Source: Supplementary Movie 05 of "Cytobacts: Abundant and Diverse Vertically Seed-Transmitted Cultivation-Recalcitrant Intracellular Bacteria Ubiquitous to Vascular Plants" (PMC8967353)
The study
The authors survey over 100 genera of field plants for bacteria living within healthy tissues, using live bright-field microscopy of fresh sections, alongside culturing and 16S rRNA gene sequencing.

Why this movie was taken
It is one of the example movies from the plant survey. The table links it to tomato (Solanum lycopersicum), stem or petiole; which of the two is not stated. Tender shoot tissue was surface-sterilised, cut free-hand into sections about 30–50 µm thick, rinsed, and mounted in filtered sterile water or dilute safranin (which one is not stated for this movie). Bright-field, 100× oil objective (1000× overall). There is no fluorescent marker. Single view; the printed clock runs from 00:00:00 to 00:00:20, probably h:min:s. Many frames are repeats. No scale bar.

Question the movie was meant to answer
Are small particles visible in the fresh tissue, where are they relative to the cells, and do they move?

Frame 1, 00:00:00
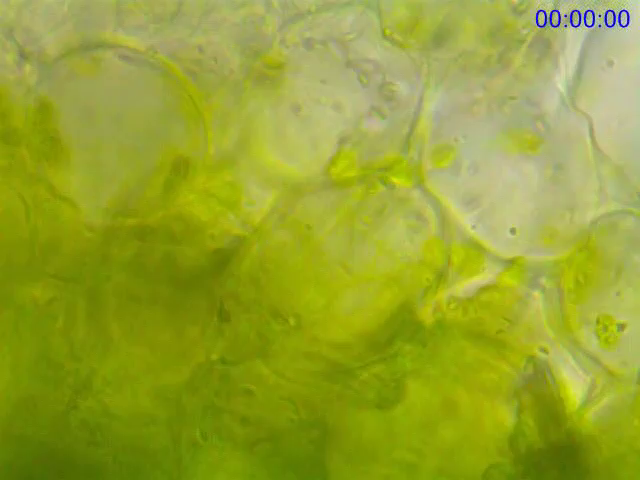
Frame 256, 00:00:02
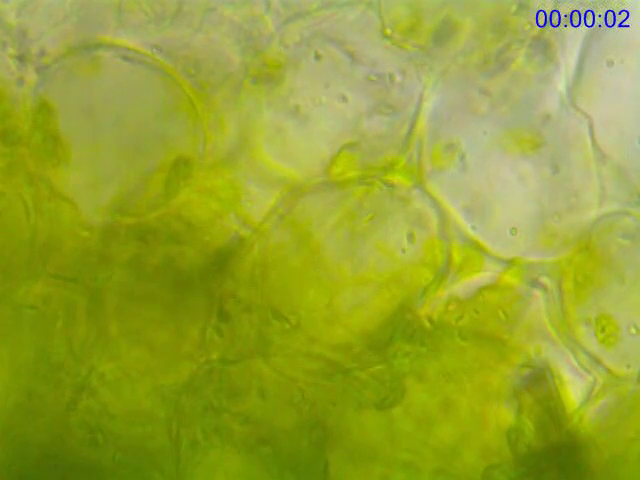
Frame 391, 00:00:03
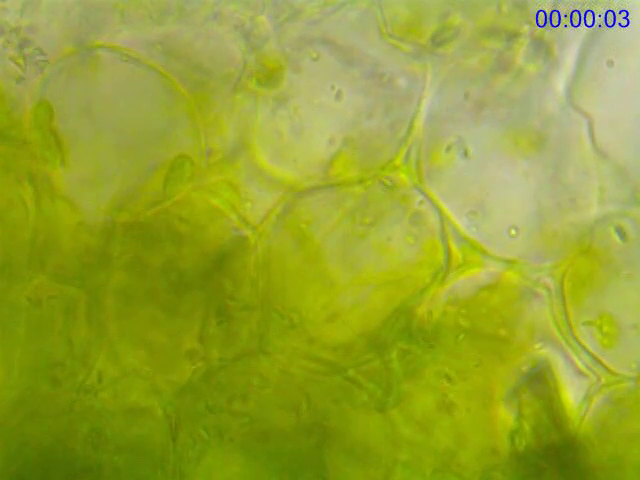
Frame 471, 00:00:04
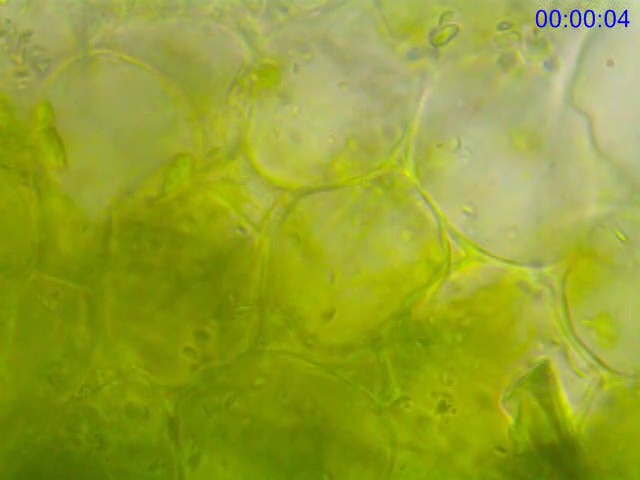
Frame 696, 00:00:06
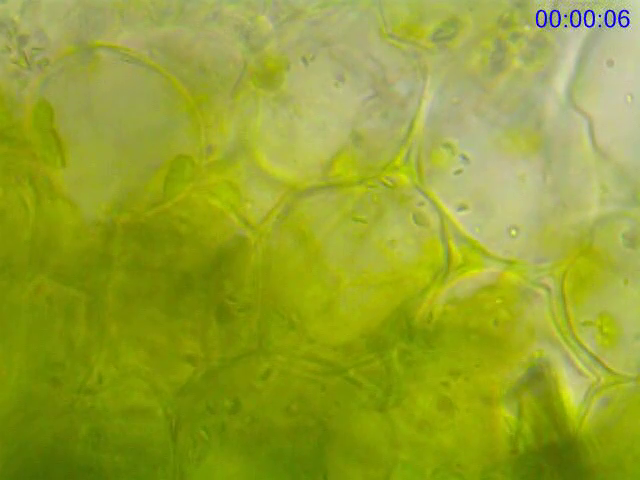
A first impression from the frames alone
Calcium oxalate crystal sand is an untested alternative for the tumbling particles. Seen in frames: many small oval to short-rod particles turn and wander at random, with no sustained run. Established knowledge: crystal sand, made of tiny calcium oxalate crystals, occurs in shoot tissues of the tomato family, and micrometre-scale crystals loose in vacuolar sap or released by cutting show Brownian motion. Inference: my notes considered bacteria, mitochondria, oil, plastid fragments and debris but not crystals. Bright-field shape and random motion do not exclude them, although the smooth rounded outlines seem to favour soft bodies for many particles. The mobile population could also be mixed.

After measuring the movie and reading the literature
Tumbling tomato-cell specks move passively; identity untested
Tiny particles loose in cut tomato cells jiggle at random like suspended matter; nothing in this movie can say whether they are crystals, cell parts or bacteria, although being seen at several depths makes heavy crystals a less likely main explanation.

The tests that would identify these particles, crossed polarisers, dilute acid and a DNA or rRNA stain, are absent from this movie and cannot be run on it. What follows is about motion and shape in one field.

Cut tomato cells hold many loose, micrometre-sized bodies. The first reader is right that they turn and wander at random: 59 of 63 track fragments have an MSD exponent of 1.2 or less, and 60 of 63 show little step persistence. Four exceed 1.2 and one has a step correlation of 0.60, so some drift or directed motion exists, and fast swimmers would have been missed. The stage does not drift. Two of four fixed patches give 0.08 px2, against 28-41 px2 for three particles. The same kind of motion occurs in three of four other movies: pure bacteria, pepper and pea. The Araucaria window is too blurred to count. Passive motion therefore does not separate bacteria, organelles and crystals.

Crystal sand is a fair missing control. The passages I read in the source and the group's two earlier papers mention no oxalate test, and crystalline sand is known in tomato anthers. As the main explanation it is less likely, about 10%. Micrometre oxalate grains should settle close to the lowest surface (inference), yet mobile spots occur in the pale cell at three near-held focal planes, 6-14, 13-16 and 5-11 per window. Most outlines are rounded, and pea shows similar ovals.

Several measurements go the other way. Spot counts fall from 14 to 5-8 near the end, and two of three followed particles lose sharpness, as settling could give. The spot counter has no empty-region control. Single dark particles reach contrast -0.28 and -0.40, and a few wedge-like bodies could be crystals.

Nor does the movie rule out bacteria. At held focus the length spread is close to that of the cultured rods (CV 0.32-0.33 against 0.29). Median length is somewhat larger (8.3-8.8 against 6.9 px) and diffusion half as fast (11 against 23.5 px2/s), but medium, walls and window length could contribute. A flat greenish body that turns edge-on, spindles and a clear sphere show that some bodies are not simple rods. I favour mostly released cell parts, about 65%.

The motion is in the source paper, as bacterial motility. What is left is a suggested control, not a result.

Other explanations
1. Crystal sand as the main class: about 10%. FOR: tomato-family crystal sand (established knowledge); crystalline sand in tomato anthers; a dark brown flickering body with contrast -0.40; wedge-like bodies; decline of spots at held focus. AGAINST: several planes; mostly rounded outlines; pea, not known for crystal sand (established knowledge), shows similar ovals.

2. Crystals as a minority: about 25%, contained within the best explanation. FOR: the same few angular or dark bodies; dark clusters in pepper. AGAINST: starch and plastid fragments look alike; no birefringence test.

3. Mostly bacteria, as the authors hold: about 20%. FOR: at held focus, length spread is nearly that of the cultured rods (CV 0.32-0.33 vs 0.29), as are contrast (0.15 vs 0.16) and exponent (0.87 vs 0.91). AGAINST: median length is larger (8.3-8.8 vs 6.9 px) and D half as large (11 vs 23.5 px2/s), though window lengths differ and viscosity or walls could explain it; 56.4% of tomato reads were chloroplast plus mitochondrial; 55% of 40 genera gave no colonies.

4. Swimming: unlikely in the tracked set, with 3 of 63 fragments at correlation 0.3 or more; fast swimmers not testable with this linking limit.

5. Noise, drift or repeated frames as the cause: under 1%.

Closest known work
Nearest: PMC8967353 (source, opened by passages): the same movie and random motion, called bacterial motility. Left as new: only the proposal of a missing polarised-light control, not a finding.

PMC7912260 (Thomas and Franco 2021, opened by passages): micro-particles in cell and callus cultures appearing as Brownian motion, including vacuolar ones, with SYTO-9 and 16S FISH. Differs: not tomato stem; no oxalate control in passages returned.

PMC4038436 (Thomas and Sekhar 2014, opened by passages): banana, Brownian-like particles tested with TTC, SYTO-9 and inhibitors. Differs: no crystal control in passages returned.

PMC7763322 (opened by passages): calcium oxalate in tomato by electron microscopy, with crystalline sand in anther parenchyma and prisms in leaf. Differs: no live motion; no stem or petiole result returned.

PMC5432768 (opened by passages): crystal sand only in Humulus pith among nine plants; no Solanaceae studied.

PMC10675387 (abstract only): oxalate idioblasts in wild tomato fruit.

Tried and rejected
Withdrawn: my earlier claim that sizes vary more than in the culture. The large values (CV 0.49 and 0.61) come from windows with moving focus, like the pea value (0.79); at held focus it is 0.32-0.33 against 0.29. Withdrawn: contrast as evidence against crystals; the detector's floor of 0.07 and edge filter compress it, and background differs between movies. Withdrawn: Araucaria as a negative. Not used: followed sphere and fixed dot; spot counts at 1317-1413 from focus jumps; counts during the sweep. First static control failed on a software argument, repeated in a check. Not run: spot count on an empty region. Searches found no crystal-based critique, but match only titles and abstracts.

